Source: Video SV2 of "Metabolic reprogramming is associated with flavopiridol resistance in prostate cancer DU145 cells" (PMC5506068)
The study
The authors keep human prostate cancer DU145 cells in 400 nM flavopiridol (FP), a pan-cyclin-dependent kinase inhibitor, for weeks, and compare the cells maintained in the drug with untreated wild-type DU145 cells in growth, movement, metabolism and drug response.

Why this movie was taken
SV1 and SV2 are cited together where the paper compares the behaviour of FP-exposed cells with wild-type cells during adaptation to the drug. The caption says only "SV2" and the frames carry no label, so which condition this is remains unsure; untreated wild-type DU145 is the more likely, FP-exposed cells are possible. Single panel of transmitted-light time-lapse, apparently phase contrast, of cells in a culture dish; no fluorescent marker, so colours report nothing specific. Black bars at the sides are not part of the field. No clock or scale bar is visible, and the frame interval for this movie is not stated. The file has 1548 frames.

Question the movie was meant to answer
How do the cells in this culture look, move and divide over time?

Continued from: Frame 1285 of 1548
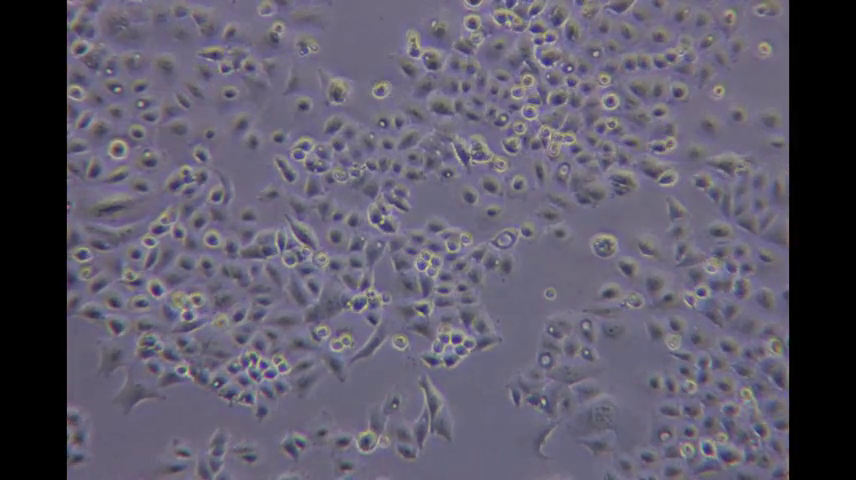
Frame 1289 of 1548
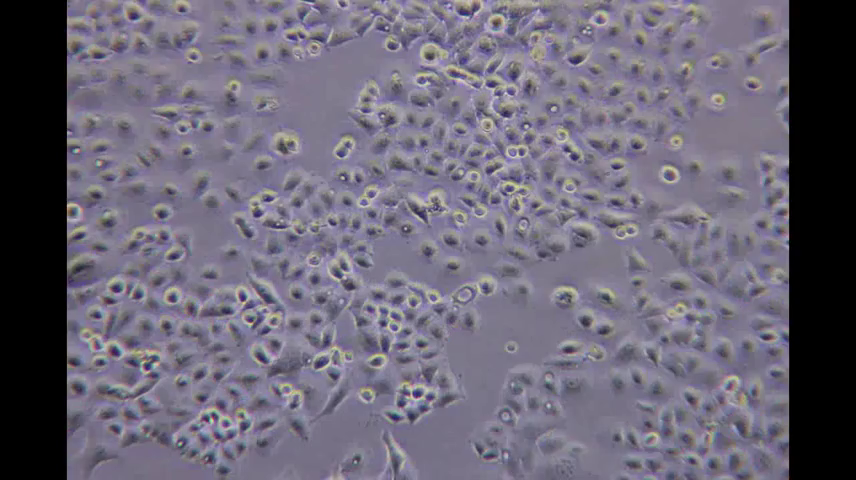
The whole field has slid as the dish was repositioned, so the cells' shared displacement is not migration; relative to their neighbours, DU145 cells keep dividing and re-adhering. The rounded cell in the upper gap cleaves into a tight doublet, confirming that its rounding was mitotic. At the edge of the right-hand cluster, an elongated bright cell also becomes two touching spheres, while a flat cell further out rounds up, probably entering mitosis. The bright four-cell knot in the central island darkens as its cells probably rebuild adhesions and begin to flatten.

In the left-centre clone, the dark, lobed cluster near the lower margin seems to give way to a long, curved, spread body. That favours blebbing or an abnormal division with recovery over death, though whether it is one cell or two end to end is unclear. The small granular body nearby is now smoother and darker, so I may have called its death too early.

The large sphere right of centre stays undivided and mottled, still consistent with mitotic delay or failing adhesion.

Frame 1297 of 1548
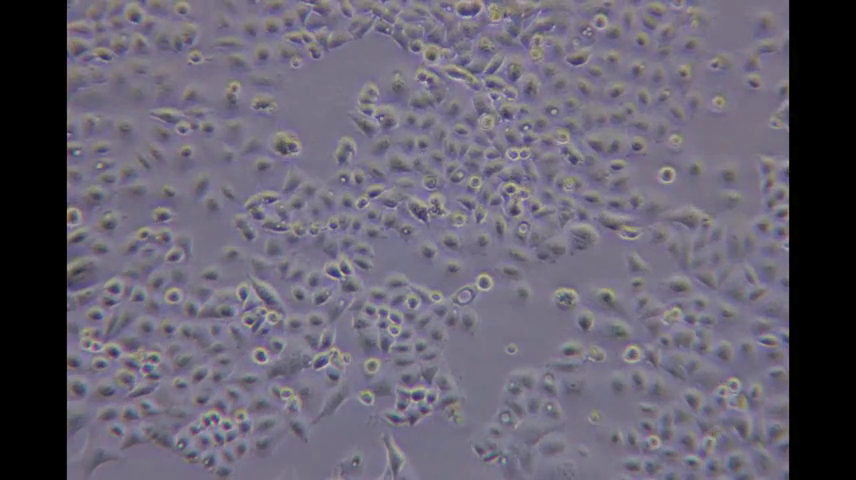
Newly divided DU145 cells are regaining adhesion while others round up, so the culture keeps cycling with little net movement. The doublet in the upper gap darkens and settles onto the dish, and the pair at the right-hand cluster's edge loses its bright spheres for a flatter, elongated outline, as daughters do when cortical tension falls and adhesions rebuild. Another pair, within the right-hand cluster, stays bright and round, so re-spreading varies in speed. The cell beside the ring-like inclusion becomes a smooth bright sphere, as does a flatter cell in the lower-right group; both are probably entering mitosis.

The long, curved body near the left-centre clone's lower margin now looks like shorter, separate bodies, favouring two cells end to end. Granular bodies appear abruptly, including beside the four-cell knot, and are more likely drifting dead cells or debris than local deaths.

The mottled sphere right of centre remains undivided, leaving stalled mitosis and failing adhesion both open.

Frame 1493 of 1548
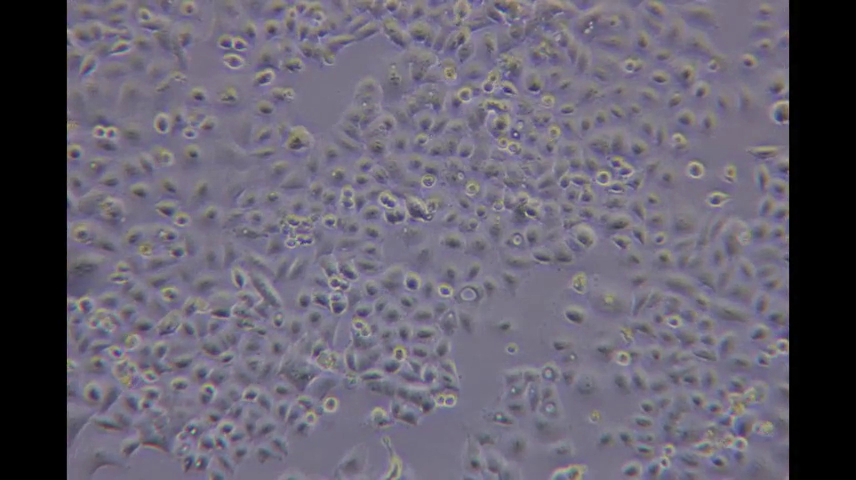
DU145 cells are turning separate clones into a near-continuous layer, because most daughters re-adhere and spread beside their sisters. At the tongue of cells projecting into the upper gap, two bright cells give rise to two tight pairs, which then darken and flatten together, again suggesting sisters with matched cycle phase. The central island's four-cell knot and the compact row along its lower margin also flatten, probably as cortical tension falls and lamellipodia extend.

New cells and short-range crawling narrow the upper gap from its left side. The gap beside the island stays open, so these cells do not rapidly invade free space. Several fresh doublets show that crowding has not halted cycling.

The mottled sphere right of centre ends as a smaller, lobed granular body, favouring failure over delayed division. Granular bodies gather at lower right, perhaps dying cells, though crowded divisions could contribute. The stretched cell near the bottom narrows and brightens, through either mitotic retraction or adhesion loss. The ring-like inclusion persists.

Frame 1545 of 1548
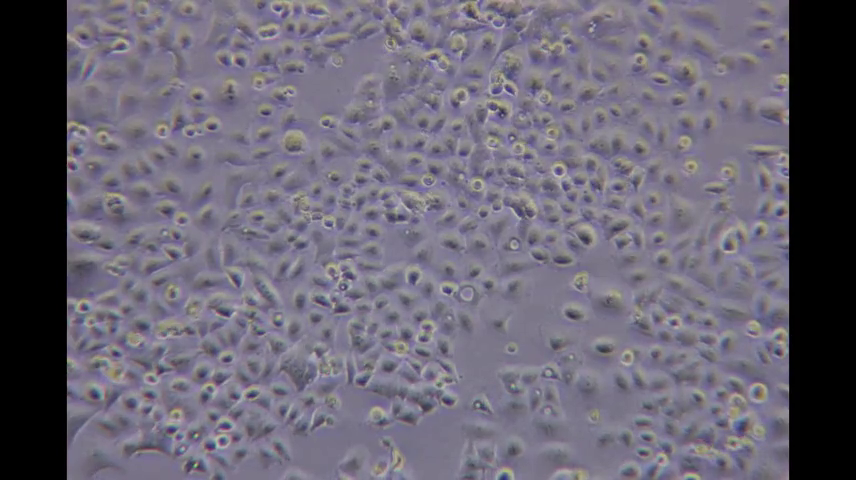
DU145 cells are still cycling as the movie ends, but the nearly filled layer also holds cells that stay round without dividing. In the upper-left clone, a bright oval beside a rounded pair cleaves into a tight doublet that then darkens. In the right-hand gap, a lone sphere forms a doublet, and two separate cells occupy that site at the end. The pair on the central island's lower corner flattens, narrowing its rounded phase to a modest part of this interval.

The giant cell's mass, still anchored left of the upper gap where it lodged long ago, contracts early from an irregular shape into a granular sphere. It neither divides nor disintegrates, so it may be alive but unable to spread. Much of the bright left-centre knot turns dull and granular, so local death or blebbing now seems likelier there than simple re-spreading, although its lowest cell divides cleanly first. The stretched bottom cell shortens into a lobed body without daughters, favouring failing adhesion.

The gap beside the island remains open. Sustained division with local failures still fits either untreated or drug-adapted cells.

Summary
DU145 cells attach, spread, divide beside their sisters and so turn scattered singles into clones, then a nearly continuous layer. At frame 1 roughly 80 cells are round and barely attached. By frame 201 most have flattened, presumably through integrin adhesion and actin-driven protrusion, and division has begun. Approximate counts rise from about 120 (201) to 230 (553), 430 (1069) and 600 (1545), about three doublings in all, with growth slowing as the field fills, although crowding makes late counts too low. Small clones are clear at frames 377–385. Dividing cells round up, cleave and re-adhere, often staying in contact, so growth and short-range crawling enlarge clones locally. Clones merge from frames 705–1265, and some gaps are still open at 1545.

Failure runs alongside growth. A giant cell tries to divide between 201 and 377 but its parts rejoin, spreads as a sheet, contracts from 633, becomes a loose sphere just after 745 and lodges elsewhere by 909 as a granular mass. That mass stays anchored and changes shape until the end, so its death is not shown. Other large cells round for long periods without daughters, and granular bodies become more common late. Some apparent deaths reversed, so granularity alone is weak evidence. Elapsed time is unknown because no clock or frame interval is given.

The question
The movie partly answers it. Its cells look round when newly seeded (1), then angular, spindle-shaped or compact in clones (385, 745), and end as a crowded, heterogeneous layer (1545). They move mainly by local crawling: gaps narrow slowly and clones stay put, with exceptions such as the ring-bearing cell that crosses about four cell widths of open ground between 745 and 909. Other jumps reflect loose drifting cells or dish shifts (1069, 1289). They divide repeatedly throughout, clearest at 377–385 and 1285–1297. In well-followed divisions, rounding and cleavage take only a few recorded images, so cells that stay round for dozens are abnormal. Sustained cycling rules out complete proliferative arrest, but cannot by itself separate untreated from drug-adapted cells. The companion movie SV1, also unlabelled, shows sparse, giant, granular cells that do not fill the field; the contrast suits untreated cells here but does not prove it. Without a label, time or scale, the movie gives no cell-cycle duration or speed and no drug effect.

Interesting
First, sister cells often round and divide together (633, 705, 1493), while neighbouring clones lag. Inherited cell-cycle state, such as CDK2 activity, could explain this. I am moderately sure of the pattern; lineage tracking with a FUCCI or CDK2 reporter, compared with randomly paired cells, would test it.

Second, very large cells seem to arise or persist through incomplete division. The giant cell separates into bridged bodies that rejoin (201–377), and two large daughters in the upper-left clone lose the boundary between them (705–745). Other big cells round for long without cleaving (1021–1370), yet some large cells divide normally (by 377). Furrow or bridge regression would leave multinucleate cells. The shape changes are clear, true fusion less so; H2B and membrane reporters with DNA-content measurement would show it.

Third, ring-like inclusions persist in living cells. One appears in a daughter right after a division near frame 343, while its sister remains a separate cell. A ring-bearing cell later crawls to the central island, rounds and respreads with its inclusion, which persists to the end. They could be large vacuoles or engulfed neighbours (entosis). I am confident the inclusions persist, but unsure what they are; mixing two differently labelled populations, with LAMP1 staining and ROCK inhibition, would distinguish these.

